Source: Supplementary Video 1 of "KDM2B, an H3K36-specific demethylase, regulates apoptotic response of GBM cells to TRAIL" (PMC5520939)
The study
The authors use short-hairpin RNAs to silence chromatin-modifying enzymes, including the histone demethylase KDM2B, in cultured human glioblastoma cells, and test how the cells respond to the death ligand TRAIL.

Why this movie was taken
It belongs to a set of four live-cell movies (control or KDM2B shRNA, each with control medium or TRAIL). From the file order and listed caption, this one is U87MG cells carrying the control shRNA (directed against firefly luciferase), given control medium without TRAIL at t=0. No condition label is visible in the frames, so the shRNA cannot be checked from the images. Single panel, greyscale transmitted light, no fluorescent marker; inverted Olympus Xcellence Pro microscope, 10x air objective, 37 °C, 5% CO2. The legend states one image per minute for 23 h; the file has 1098 frames. The scale bar at lower right is not clearly legible.

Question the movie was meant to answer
How do the shape, arrangement, number and survival of these cells behave over about a day under this condition?

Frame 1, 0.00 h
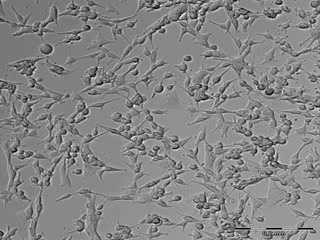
These U87MG glioblastoma cells grow as an adherent culture whose shape reflects a balance between integrin adhesion and actin-driven spreading on the plastic, and contractility and cell-cell adhesion, which pull cells together. In other work, TRAIL binds the death receptors DR4 and DR5, which recruit FADD and caspase-8. Executioner caspases then make the cell shrink, bleb and detach. KDM2B, a histone demethylase that also brings a Polycomb complex to CpG islands, could set the threshold for that response by controlling pro- and anti-apoptotic genes. This movie should have neither trigger, since the shRNA targets luciferase and no TRAIL is added, so it measures baseline migration, division and death.

At the start the population is mostly attached and subconfluent. Spindle-shaped and stellate cells extend long processes and join into cords around bare substrate, a pattern U87MG commonly adopts, and a few very broad, flat cells spread among them. Many compact, rounded cells sit along the cords and in grape-like clusters. These could be mitotic, loosely attached, piled on neighbours or dying, and a single unlabelled frame cannot separate these. Small particles nearby may be debris from earlier death. Whether rounded cells divide and respread, or bleb and stay round, will distinguish turnover from loss.

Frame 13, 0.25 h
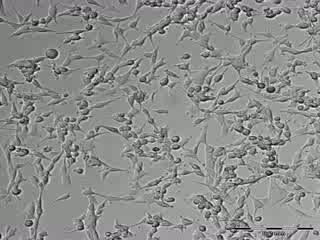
The cells are remodelling their contacts and processes while the cord network holds, as expected for a motile culture with continual actin protrusion, adhesion turnover and myosin-driven retraction. At the lower left, a spindle cell that was linked to a neighbouring cord has lost that bridge and now lies alone. In the upper middle, a round cell has become angular and short-processed, so that one is attached and probably respreading rather than dying. Other cells have become compact and sharply contrasted, including one within the central cords and one at the lower left. Mitotic entry, weakened adhesion or early death could each explain this, and no clear cleavage or sustained blebbing separates them yet.

The large sphere at the upper left has shifted without extending processes, so it is probably loosely attached and displaced passively. The thin central flat cell is harder to see, but compression smooths its faint edges, so I do not read this as detachment. There is no widespread rounding or loss of cells, consistent with absent TRAIL.

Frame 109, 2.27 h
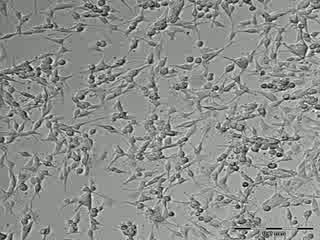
The culture is remaking its network: cells are withdrawing from old cords, crawling and forming new contacts, so the cords are temporary alignments rather than fixed structures. The long diagonal cord in the upper middle thins and breaks into short groups, and the one at the lower left separates into individual spindles. Meanwhile, thin elongated cells spread into a bare gap right of centre. Rac-driven protrusion with RhoA-myosin retraction probably powers both, with cell-cell adhesion and tension gathering other cells into clumps, such as the new one at the lower edge.

The large sphere at the upper left has joined the neighbouring cluster by about 0.65 h, still without processes, which suggests adhesion to other cells rather than spreading. In the upper part of the field, close pairs of round cells are now present. The most isolated pair formed when an already round cell met a cell from the adjoining strand between about 1.6 and 2.1 h, so these two are chance neighbours, not daughters. No wave of rounding, blebbing or detachment appears, so baseline death remains low at most, though individual losses could be missed.

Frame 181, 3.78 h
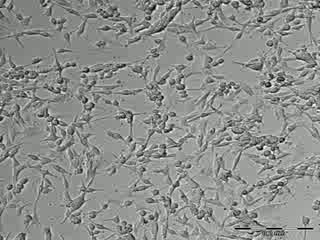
The glioblastoma cells are drawing together into thicker cords while the substrate between them clears, so attraction and contractility are locally winning over dispersal. Right of centre, loosely joined cells compact into a tight cord with round cells along one side, and a bare gap opens above it. Below, scattered flat cells align into a new diagonal cord, and another bundle condenses at the top. Actomyosin tension transmitted through cell-cell contacts, plus crawling along neighbours, probably drives this. Because new cords form as others shift, it looks like rearrangement rather than cell loss.

Rounded cells have different fates. A sharply contrasted oval cell below the right-hand cord becomes angular and extends processes, so it was viable. In the upper middle, the isolated round pair separates early: one member rejoins the neighbouring group while the other stays round and smooth, so poor attachment or a long mitosis is possible for it. A second cell nearby rounds into a large sphere by 2.5 h and, between about 2.8 and 2.9 h, gives way to two smaller bodies side by side. This is probably a division, although a neighbour touching the sphere prevents certainty. I see no widespread blebbing or detachment.

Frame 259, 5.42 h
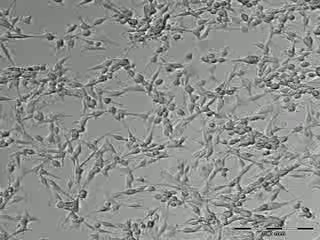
The cords are cycling between contraction and extension, so the tension that gathers these glioblastoma cells is repeatedly offset by crawling and new protrusion. Right of centre, the tight cord loosens into a lobed clump by about 4.3 h, and several round cells along its lower side give way to spindles, suggesting that some respread or merged into the group. The diagonal cord below bunches into a short bundle by 4.6 h, then lengthens again and links to cells at its lower end. At the top, the thick bundle instead collapses into a compact mass, probably because cell-cell cohesion and actomyosin pull outweigh its substrate anchorage.

In the upper right, the broad tapered cell contacts a small round-cell group through its long process and keeps that link for about an hour. In the upper left, a cell rounds at about 4.4 h, carries a bubbly fringe at 4.55-4.75 h, becomes two-lobed by 4.8-5.0 h and resolves into two separate bodies by 5.2 h. Division with surface blebbing would fit, but two overlapping cells could look the same. The isolated smooth sphere in the upper middle has now stayed round for over 3 h, making ordinary mitosis less likely. There is no spreading blebbing or general loss, so the culture still looks largely viable.

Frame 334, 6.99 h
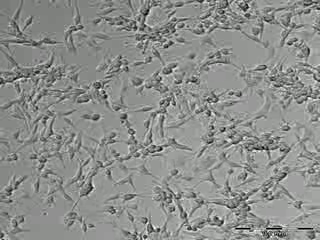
The glioblastoma cells keep exchanging members between cords and clumps, with local compaction here coinciding with outgrowth beside it. Right of centre, the lobed clump tightens into a cord by about 6.2 h while spindles fan out along its lower side. By 7 h, these and nearby stellate cells span the space towards the diagonal cord, whose lower end has gathered into a knot. Actomyosin tension probably compacts the groups, while cells with good substrate grip crawl free.

In the upper right, the broad tapered cell moves along its long process into the small round-cell group, leaving bare substrate behind, so that contact preceded directed migration. At the lower left, an angular body stretched between neighbours rounds up by about 6 h, then is drawn into a teardrop still tethered to the cells below. Its single smooth outline suggests one unusually large cell rather than a group, pulled by a bridge under tension.

The smooth sphere in the upper middle stays round, now for about 5 h, favouring poor attachment over ordinary mitosis. In the upper left, a cell that has become dark and knobbly stays compact from about 5.2 h to nearly 6.8 h and could be dying, but there is no general blebbing or loss.

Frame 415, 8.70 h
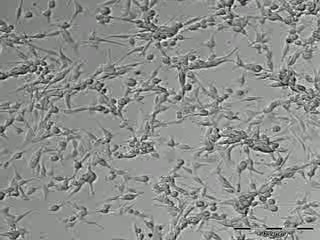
The cells are pulling on their neighbours while still gripping the substrate, and the large cell at the lower left now shows this most clearly. Its tether to the cells below is lost between about 7.4 and 7.6 h, and it draws up into a smooth, near-perfect sphere by 8.1 h, roughly one and a half times as wide as the round cells around it. It puts out a new downward process by about 8.3 h and is stellate again by 8.7 h. Rounding on release supports the earlier idea of a bridge under tension, probably actomyosin-driven, and the regrowth of processes without cleavage shows that this was neither death nor mitosis.

Right of centre, spindles bridge the cord and the knot below from about 7.3 h. The knot tightens into a smoother mass by 8.4 h, and the bridge thins to a tear-shaped cell whose single long process still reaches the edge of the knot at 8.7 h. The central cord shortens into a clump, while upper-middle cells align into a new branched cord.

The long-lived smooth sphere can no longer be followed with confidence among other round cells, so its fate is unresolved. I see no clear cleavage or widespread blebbing, and the population remains largely attached.

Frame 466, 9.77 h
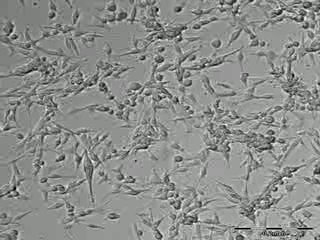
The cells are redistributing tension through their contacts: some cohesive masses loosen, while others are drawn out along one axis. The large cell at the lower left shows this best. Its several processes reduce to two opposed ends by about 9.05 h, and by 9.7 h it is one slender spindle, roughly 130 µm long if the scale bar is 0.2 mm, held between a cord above and a small foot below. Anchorage at both ends, with actomyosin pulling between them, probably explains this and supports the earlier tether reading.

Right of centre, the slender bridge that survived at 8.7 h is reinforced. The tear-shaped cell merges into a stellate group by 9.05 h, and a thicker process from that group reaches the lower knot by about 9.6 h. Spindles also converge on the knot from its other side, leaving a V-shaped junction. The central clump fans out, so its compaction was reversible too.

In the upper right-centre, a stellate cell withdraws its processes from about 9.5 h, is a polygon by 9.7 h and a large, smooth sphere by 9.77 h, making it a mitosis candidate; weakened adhesion is the alternative. I see no clear cleavage or general blebbing.

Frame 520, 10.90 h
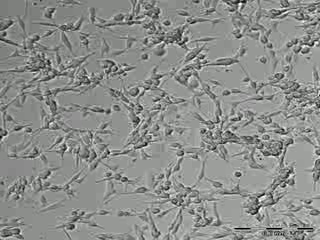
One glioblastoma cell divides. The rounded cell in the upper right-centre stays spherical until about 10.3 h, then a furrow splits it into two equal, touching daughters within about 4 min, 10.31-10.35 h. Cleavage roughly half an hour after rounding fits an ordinary mitosis, in which the cell softens its substrate grip, rounds and then closes an actomyosin ring. The daughters stay together as compact cells beside the strand, so the population is proliferating.

Elsewhere, cells reroute tension. The lower-left spindle loses its foot between about 9.76 and 9.80 h and recoils upward to about a third of its length, as expected of a contractile cell held under tension. Right of centre, the process reaching the lower knot is lost by about 10.15 h. The cord's far end then rounds into a compact, lobed mass as cohesion and probably actomyosin pull outweigh substrate grip, while spindles link it to the shortening diagonal cord by 10.5-10.7 h.

In the gap below that mass, a spindle loses its tail at 10.7-10.8 h and rounds up by 10.9 h, so the isolated round cell there was attached moments before. Small particles under the mass from about 10.15 h may be debris from a local death, but there is no general blebbing or loss.

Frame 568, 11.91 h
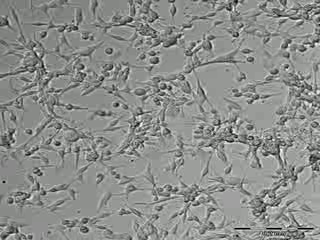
The glioblastoma cells are reinforcing the bridges that carry load between groups, and a rounded cell is regaining its grip on the substrate. Right of centre, the compact mass draws out toward the cord below: its smooth underside tapers along the existing bridge by about 11.4 h, and two parallel strands span the gap by 11.6-11.9 h. Tension probably aligns cells along the bridge, with actomyosin pull resisted by anchorage at both ends. The small gap inside the lower knot widens into a ring around bare substrate, so cohesion there has loosened without the group dispersing.

The isolated round cell in the gap stays spherical until about 11.2 h, becomes angular by 11.4 h, then tapers into a teardrop. It was therefore viable and is probably respreading after only about half an hour. In the upper right-centre, the bulky part of the cord gives way to a long tapered spindle reaching the central group, while the neighbouring spindle broadens and extends its processes. The two daughters remain next to each other at the end of a strand. One appears to send out a thin process by about 11.5 h while the other is still compact, so reattachment after division seems slow and uneven.

Other smooth round cells remain scattered, but I see no further cleavage, sustained blebbing or general loss.

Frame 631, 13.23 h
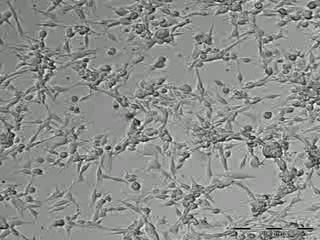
The glioblastoma cells are strengthening some links while releasing others. In the upper right, a teardrop-shaped cell below the broad tapered cell reaches the small group by about 12.35 h, then becomes a separate spindle by 13.0 h. The group's upper arm thickens into a strand anchored at a round cell, with a chain running up from it. Other spindles align below to connect the group with the central cord by 13.23 h. Crawling cells probably follow and reinforce these lines of tension. In the cord at right, a lobed mass tightens into a near-sphere, as cell-cell cohesion outweighs spreading. Left of centre, cells withdraw into bordering strands and leave bare substrate.

In the lower middle, a stalked cell loses its stalk and is a large sphere by about 13.1 h; mitosis or weakened adhesion could explain it. Two other spheres appear abruptly, one at right between 12.1 and 12.26 h and a very large one at the lower left at about 12.5 h, so both probably drifted in unattached. The lower-left sphere stays smooth until 12.95 h, turns deeply lobed within about 5 min, and is a smaller, dark body against its neighbours by 13.2 h. Violent blebbing or an irregular division of a giant cell could each do this. There is still no general loss.

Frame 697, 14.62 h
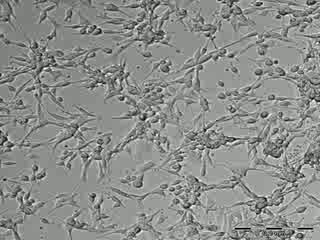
The glioblastoma cells are drawing loose chains into straighter load-bearing strands, while several rounded cells regain their grip. At right, the upper strand becomes a taut arch anchored in the dense group as the substrate beneath it clears by 14.62 h. Below it, separate spindles join end to end into a second strand by about 14.16 h. Crawling along neighbours, with actomyosin tension between anchored ends, probably drives both. The near-spherical mass loosens into a lobed cluster from about 14.39 h, so its compaction was at least partly reversible.

In the lower middle, the large sphere tapers into a pear shape without visible cleavage, favouring weakened adhesion over the mitosis I suggested. The upper-middle round pair also extends processes. The isolated round cell at right stays round, its fate open.

Beside the lobed cluster, a speckled patch appears by 13.93 h and persists. It may be debris from a local death or a vesicle-rich flat cell, but there is no general loss.

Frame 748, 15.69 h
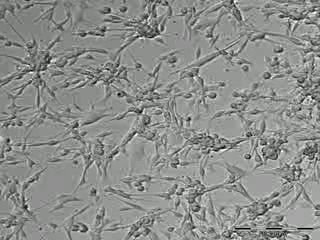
The glioblastoma cells are losing one load-bearing strand and bridging a gap elsewhere, so a taut link can fail within minutes while the culture stays attached. At right, the arch holds to 14.98 h but is broken by 15.17 h. Its inner cells gather into a small clump and the outer part is drawn into the dense group, as expected if actomyosin tension exceeded a weak contact or anchor. The strand below persists, thinner by 15.69 h. In the left-centre, a broad flat cell spreads by 15.33 h and links the stellate group to the central cord.

Of two round cells near the broken arch, one elongates and was therefore viable; the other stays spherical. Another cell below the long upper strand becomes a teardrop by 15.17 h, then rounds again, so rounding can reverse either way. The isolated round cell at right, spherical for about 3 h, vanishes between 15.39 and 15.44 h, as a poorly attached cell floating off would.

The speckled patch fades from 14.98 h and is gone by 15.33 h, favouring dispersing debris over a flat cell. A new round cell appears beside the lobed cluster at 15.17 h, but there is no clear cleavage or general loss.

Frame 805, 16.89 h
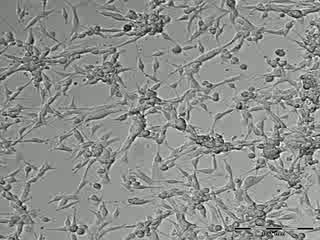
The glioblastoma cells are combining repolarisation with further cord tightening, so one cell crosses open ground while neighbouring groups pull together. At the lower right, a broad fan-shaped cell at the stellate junction draws into a rounded flap by about 16.3 h. It then advances into the bare gap as a leaf-shaped cell with a process toward the opposite cells by 16.7-16.9 h. Retraction of old edges followed by Rac-driven protrusion probably explains this reversal.

The lobed cluster above tightens into a smoother mass, while the knot below loosens along its cord, so compaction still runs both ways. Between the central and right-hand cords, spindles condense into strands, and a bulky smooth body is evident on them by 16.89 h. It could be a contracted cell or a small group.

The round cell beside the cluster stays smooth and spherical, now for about 1.7 h. A darkly contrasted round cell on the upper clump from about 16.5 h could be mitotic or dying. I see no clear cleavage, spreading blebbing or general loss.

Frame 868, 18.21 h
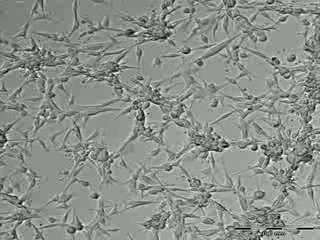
The glioblastoma cells continue to reverse direction, and the cell that crossed open ground now gives up its spread shape. The leaf-shaped cell at lower right is still broad at 17.1 h, retracts toward its rear by 17.3 h, trailing a thin fibre to the cells opposite until about 17.4 h, and is nearly spherical by 17.6-17.8 h. A thin process links it to those cells again from about 17.9 h and still holds at 18.2 h. Adhesion release with actomyosin contraction, leaving a retraction fibre, probably explains the rounding; mitosis is possible, but I see no cleavage or blebbing.

Above it, the dense group beside the lobed cluster condenses into a second mass from about 17.3 h, and the central-right cord shortens into a clump while a thin strand keeps them joined. Both masses look spikier by 18.2 h, so cohesion is again partly relaxing. The upper-left-centre group draws back, then connects to the central group by about 18.0 h.

On the upper clump, a second, smaller dark body becomes visible beside the darkly contrasted cell at about 17.67 h, and that cell tapers by 18.2 h. This weakens the death reading and leaves division open, though I see no furrow and a neighbour could be the second body. There is still no general loss.

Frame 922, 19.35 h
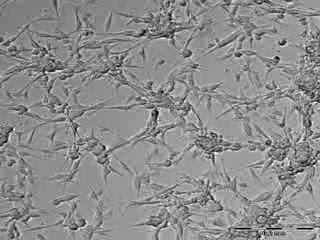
The glioblastoma cells are drawing the central network into straighter strands while several rounded cells regain their grip, so loss of spreading here is again largely reversible. The bumpy central group flattens into a bundle of aligned cells by about 19.2 h, joined to the upper-left-centre group by a thicker diagonal strand. Its bulky link to the clump below slims to a narrow bridge as the substrate clears. Actomyosin tension along anchored contacts probably drives both changes.

Nearby, a round cell leaves the tip of the long spindle by 18.6 h, reaches the flat cells below by 19.0 h and then extends processes. A second, to the right of the central group, tapers from 18.6 h and joins a strand. At lower right, the retracted cell keeps its thin process until about 18.7 h, becomes pear-shaped by 18.6 h and a leaf again by 18.9 h, without dividing. Its rounding was therefore a temporary loss of grip, not mitosis.

At lower left, a teardrop rounds beside an existing sphere, so that pair need not be daughters. There is no clear cleavage, spreading blebbing or general loss.

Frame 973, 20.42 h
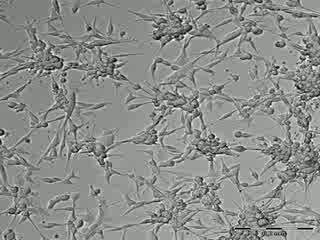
The glioblastoma cells are concentrating into compact clumps while the links between them are stripped to fewer cells, so cohesion is now outrunning substrate grip in several groups. The upper group shows this best: it sheds its long leftward strands and gathers into a berry-like mass by about 19.7 h, staying compact with only short spikes. Between the lobed cluster and the right-hand mass, the chain of several cells thins by 19.87 h to one spindle with a fine process, which still holds at 20.42 h. The central group's contact with the cells to its left is also lost by about 19.87 h. Actomyosin pull on weak contacts probably drives these changes.

The clump below the central group slides along the diagonal strand toward the lower-left group, so strands also seem to guide migration.

Beside the stellate cell at lower right, a rounded cell extends a process by 20.25 h and was therefore viable. Dark specks appear briefly, perhaps drifting debris, but I see no clear cleavage, spreading blebbing or general loss.

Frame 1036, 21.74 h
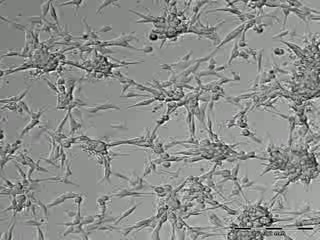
The glioblastoma cells are rebuilding links that had been stripped back, so cohesion no longer outruns anchorage everywhere. Below the central group, spindles line up into near-vertical strands by about 21.1 h, and the clump beneath flattens into an elongated cord by 21.3 h. Its leftward neighbour also stretches out, joining it more continuously to the lower-left group. Traction from both ends probably aligns these cells. The thin bridge to the right-hand mass survives and carries more cell bodies by 21.3-21.5 h, which suggests that cells migrate along it.

Not every bridge holds: a spindle from the central-right cord reaches toward the lower cord by 21.1 h, then shortens into a small clump between 21.5 and 21.7 h, as expected if a weak anchor released under actomyosin tension. Just below, a tailed round cell loses its visible process, then regrows one, so it was viable.

A dark, round cell persists at the upper group's edge from about 20.9 h; mitosis and death both remain possible. I see no clear cleavage, spreading blebbing or general loss.

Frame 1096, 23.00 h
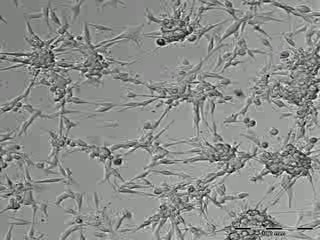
The glioblastoma cells are still exchanging contacts at the end, but more of them are losing substrate grip. The right-hand mass tightens into rounded lobes by about 22.4 h. Spindles below its bridge gather into one strand that meets it by 22.6 h, leaving bare ground, probably as cells crawl along lines of actomyosin tension. Across the field, bare substrate widens while cells pile into fewer dense masses.

I should correct the tailed-cell reading: the "tail" stays behind as a separate spindle while the round body joins the clump, so it does not prove viability. Two touching round cells beside that clump at 23.0 h were already close together by about 22.5 h; they could be daughters, but I see no cleavage.

Another cell stays round in the gap from 21.95 h, and a dark one appears by the lower-left group at 22.8 h. The upper group's dark cell has stayed spherical for about 2 h, making death or poor attachment likelier than ordinary mitosis. At lower left, a stalked round-cell group collapses down its stalk at 22.1-22.3 h and leaves a speckled patch from about 22.4 h, possibly a local death, although retraction of the group could leave similar fragments. Losses look sporadic; most cells remain attached and motile after 23 h.

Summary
U87MG glioblastoma cells balance substrate adhesion and protrusion against cohesion and contractility, probably integrin- and Rac-driven spreading opposed by RhoA-myosin pull. At 0 h they form a subconfluent mesh of spindle, stellate and round cells. By 2-4 h old cords break while new ones condense, and from 4 to 9 h groups alternately compact and fan out. One large cell at the lower left shows the tension: it rounds after losing its tether at 7.4-7.6 h, regrows processes by 8.7 h, stretches into a long spindle and recoils within minutes when its foot lets go at about 9.8 h. A stellate cell in the upper right-centre rounds by 9.77 h and divides into two daughters at 10.31-10.35 h. From 11 to 15 h cells align into straighter strands, one of which breaks between 14.98 and 15.17 h. From 16 to 20 h several rounded cells respread, while others stay round. Compaction outpaces anchorage around 20 h, though some links are rebuilt by 21.7 h. At 23 h the culture has coarsened into fewer, denser masses joined by spindle strands across clearer substrate. Dark round cells and a speckled patch suggest sporadic late death.

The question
The movie answers partly. Shape and arrangement are clear: cells stay motile and switch between spindle, stellate and round forms, while the mesh becomes separated, strand-linked clumps, with most of the coarsening after about 18 h. Survival is fairly clear at population level, since no wave of blebbing or detachment appears and most cells remain attached at 23 h. Such a wave would be recognisable: in the companion movie listed as KDM2B shRNA with TRAIL, spread cells give way to rounded cells, bubbly clusters and debris between about 4 and 8 h. Single deaths are uncertain without a marker. Proliferation occurs, with one clear division and a probable one near 2.8 h, but total number is not answered, because cells pile up and cross the field edge. The frames cannot verify the shRNA, and one field per condition gives only a baseline for KDM2B and TRAIL effects.

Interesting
First, the network coarsens into dense, probably multilayered masses with radiating spindles, most obvious at 23.00 h. Cohesion and contractility may be overtaking substrate grip, as in tissue dewetting. In cultured smooth muscle sheets, contractility drives similar three-dimensional clusters and myosin inhibition delays them (PMC10008632). I am confident of the coarsening, less of its cause here. Myosin inhibition, N-cadherin blockade or stronger matrix coating should test it.

Second, rounding has several meanings. It came before division after about half an hour in the cell that cleaved at 10.3 h; it reversed without division in the isolated cell that respread at 11.2-11.9 h and in the leaf-shaped cell that was round at 17.6-17.8 h and spread again by 18.9 h; and a cell that stayed round for about 3 h simply disappeared at 15.4 h, probably unattached. Roundness alone would therefore overcount TRAIL deaths. I am confident of this; a caspase-3/7 reporter, membrane-integrity dye and histone marker would separate death, detachment and mitosis.

Third, strands may carry load and guide cells: cells recoil when links fail, and cell bodies accumulate on the bridge to the right-hand mass at 21.3-21.5 h. Tension is well supported by the recoil at 9.8 h, guidance only tentatively. Laser cutting, traction-force microscopy and sparse nuclear labelling could test both.

